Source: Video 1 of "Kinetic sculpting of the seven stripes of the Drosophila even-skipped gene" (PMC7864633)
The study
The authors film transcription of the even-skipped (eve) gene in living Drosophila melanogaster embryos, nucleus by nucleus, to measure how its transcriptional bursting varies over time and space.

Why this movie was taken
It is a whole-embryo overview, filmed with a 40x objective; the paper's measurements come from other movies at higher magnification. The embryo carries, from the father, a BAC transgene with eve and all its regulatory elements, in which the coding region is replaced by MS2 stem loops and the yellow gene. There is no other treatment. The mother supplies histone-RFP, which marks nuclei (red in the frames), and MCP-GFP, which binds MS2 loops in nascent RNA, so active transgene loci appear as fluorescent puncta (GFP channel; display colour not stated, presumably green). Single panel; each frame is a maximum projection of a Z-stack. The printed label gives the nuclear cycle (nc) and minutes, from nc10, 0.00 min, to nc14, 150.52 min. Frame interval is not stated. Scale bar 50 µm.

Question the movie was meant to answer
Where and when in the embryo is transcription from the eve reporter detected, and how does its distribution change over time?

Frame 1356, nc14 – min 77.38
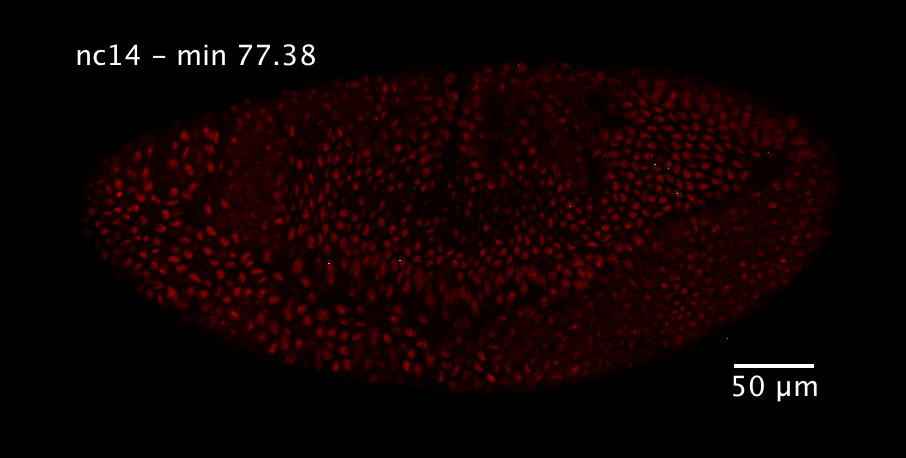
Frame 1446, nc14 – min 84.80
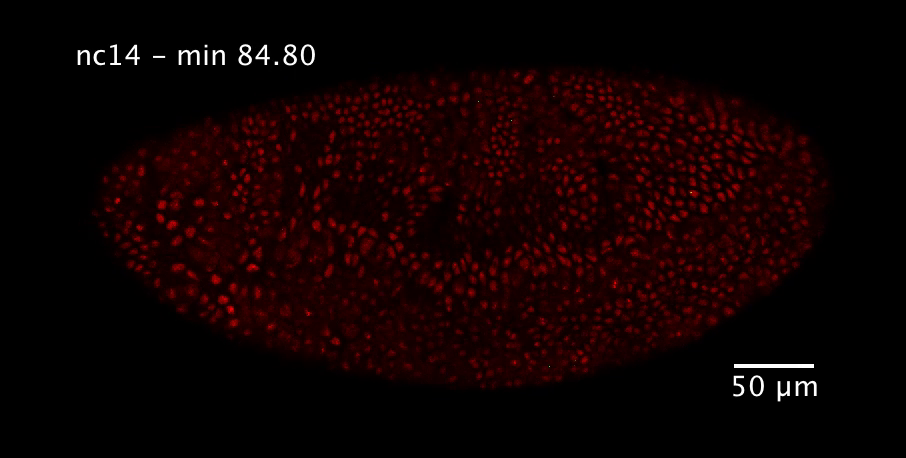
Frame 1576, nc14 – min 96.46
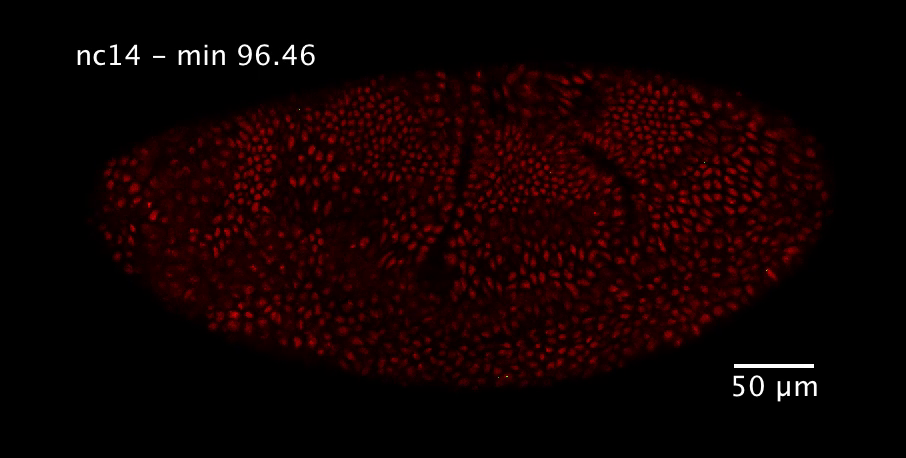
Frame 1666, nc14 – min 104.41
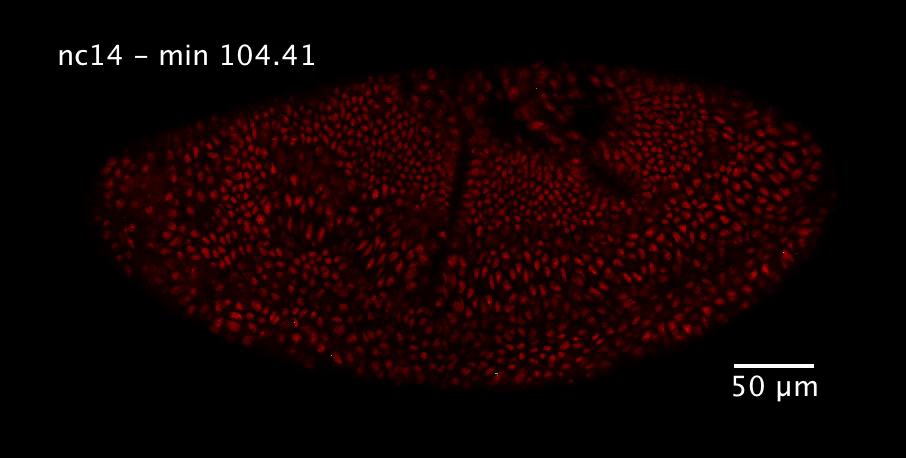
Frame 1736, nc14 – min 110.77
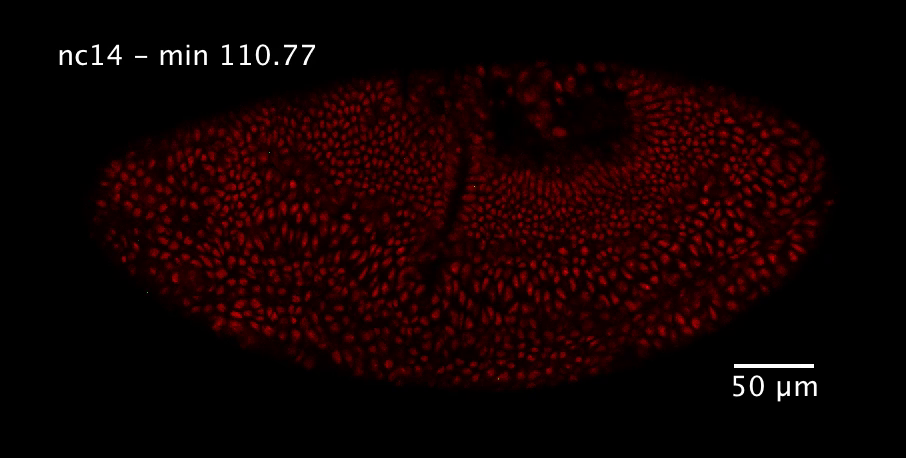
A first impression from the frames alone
The anterior dorsal cleft becomes deep and lasts over an hour, while its posterior partner flattens. Seen: the two clefts open within about 10 min of each other. The posterior one shortens and disappears by about 107-109 min, whereas the anterior one sharpens, crosses much of the flank and is still present at 150.52 min, with bank nuclei pointing into it. Established: dorsal transverse folds are normally shallow and transient, and germband extension flattens them. Inference: without a visible cephalic furrow, this fold may act as the main sink for compression between head and extending germband, or incomplete extension may fail to pull it open. Naming it a dorsal fold is itself uncertain; it could be an ectopic buckle.

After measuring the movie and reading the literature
Front fold on fly embryo's back persists
In the one fly embryo that could be examined, filmed under a coverslip, two folds opened across the back during gastrulation; the rear one vanished after about 40 minutes while the front one, halfway along the body, was still there about 79 minutes later, but its depth and cause are untested.

First, what could not be tested: the film is a projection, so fold depth is unknown, and no other movie inspected runs past about 50 min of nc14. Everything here is 1 of 1 embryo.

Two clefts open across its dorsal side in early gastrulation. The posterior one is visible by 66-68 min, the anterior one by about 72 min. The posterior cleft drifts backwards, runs into a dark dorsal opening with large sparse nuclei, and is gone by about 110 min. The anterior cleft keeps its place about halfway along the egg and is present in the last frame, at least 79 min in all. Its detected length reaches 91-118 um at 95-101 min and about 106 um at the end, against at most 45 um in control regions. Growth is not steady, the detected part shifts ventrally, and between about 79 and 93 min the detector mostly falls to control level, so continuity there rests on eye and kymograph. The contrast in lifetime is real; 'deep' is not shown.

Eve stripe 1, where the cephalic furrow belongs, is at 28% of egg length; the cleft lies near stripe 3. With its partner near stripe 5/6 it is most simply the anterior dorsal transverse fold. No cephalic furrow is visible.

The proposed role, a sink for compression, is not supported, though not excluded. For it: banks converge across the cleft at 76-92 min, 0.25-0.40 um/min in wide windows and up to about 1.0 um/min locally. Against it: wider dorsal tissue is stretching as the folds appear, and after about 94 min the banks separate, 0.65 then 0.2 um/min. So the fold takes in tissue while growing, then persists without doing so. I infer that it fails to flatten. Stress was not measured, and these velocities include drift, division and curvature.

The embryo was glued, oiled and coverslipped, and its visible dorsal-posterior tissue moves backwards. Mounting or misdirected germ-band extension may be the cause; both are untested.

The source text searched, Figure 2 and Figure 7 supplement 1 do not report the fold; other figures were judged by legend only. The nearest result is PMC12527943, where some furrow-deficient embryos form a deeper anterior dorsal fold. What remains new is one long-lived example. Ectopic folds occur in 28 of 36 wild-type embryos in PMC12527948, so a stray fold alone is ordinary.

Deciding test: z-stacks of uncompressed siblings past 150 min, scoring fold depth, fold lifetime and presence of a cephalic furrow.

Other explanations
Identity and cause of persistence are separate questions; the percentages for causes can overlap.
IDENTITY. 1. Ectopic passive buckle: ~20%. For: ectopic folds occur in 28 of 36 wild-type embryos. Against: those lie round the head-trunk boundary, and mutant ones fold and unfold faster than the cephalic furrow; this is at ~48% egg length and lasts. 2. Displaced cephalic furrow: ~5%. For: the cephalic furrow normally lasts about 90 min. Against: it forms at ~33% egg length with posterior midgut invagination; this is two stripes behind stripe 1 and starts dorsally. 3. Projection or splice artefact: <3%; it keeps its place across refocus steps.
CAUSE. 4. Compression sink replacing the cephalic furrow (first reader): ~15%. For: no cephalic furrow visible; local convergence of 0.25-1.0 um/min at 76-92 min; a deeper anterior dorsal fold is reported in some embryos lacking the furrow with re-oriented divisions. Against: wider stretching at onset, separation of banks after ~94 min. Stress was not measured. 5. Failed or diverted germ-band extension: ~30%, overlaps the best explanation. For: visible dorsal-posterior tissue moves posteriorly, not forward; a dark opening with large nuclei forms between the folds. Against: the other side is unseen. 6. Glue, coverslip or phototoxic pinning: ~25% as a contributor. For: heptane glue, Lumox film, oil and coverslip; cleft x hardly moves. Against: no uncompressed control either way; the Methods' claim of normal development rests only on nuclear-cycle timing.

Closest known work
Nearest: PMC12527943 (opened, passages read): the cephalic furrow as a mechanical sink; 6 of 13 embryos with btd RNAi and re-oriented head mitoses showed shallower buckling, smaller bucklings and/or 'a deeper anterior dorsal fold'. It also suggests dorsal folds may manage stress. Same: no cephalic furrow and a prominent anterior dorsal fold. Left as new: in 1 embryo, the anterior fold extends down the flank and outlasts its partner by about 40 min; no statement on persistence of that fold was in the passages read, and here depth and cause of furrow loss are unknown.
PMC12527948 (opened, passages read): ectopic folds in cephalic-furrow mutants and in 28 of 36 wild-type embryos; compression from mitotic domains and germ band. Differs: folds at the head-trunk boundary, faster unfolding.
PMC8675927 (opened, passages read): dorsal fold formation by polarity feedback; external forces proposed to be dispensable. Persistence not addressed in the passages read.
PMC7717907 (opened, passage read): sustained dorsal invaginated pockets after optogenetic Rho1 activation, sometimes where the dorsal transverse folds form. Differs: light-induced.
PMC4846315 (opened, passages read): nothing on dorsal folds in passages returned.
Searches did not return the classic dorsal-fold papers, so normal fold lifetime was not checked in print.

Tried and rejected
First optical-flow run gave no output, replaced by block matching. First detector crashed. The second is noisy: control regions reach 45 um, it loses the anterior cleft at 1377-1537, and its posterior readings after ~1585 are at control level or come from the dorsal opening. Backtracking leaves the visible surface, so stripe assignment is approximate. The bank velocity of -1.45 um/min at 1281-1345 is from y150-270, mostly below the early cleft, so it is not used as evidence about the fold. Bank windows do not separate drift, division and curvature from unfolding. Local convergence at 76-92 min went against a pure 'no sink' reading and is kept. Could not be run: depth reslices, uncompressed controls, bank-nucleus orientation, nucleus-by-nucleus tracking into the cleft.

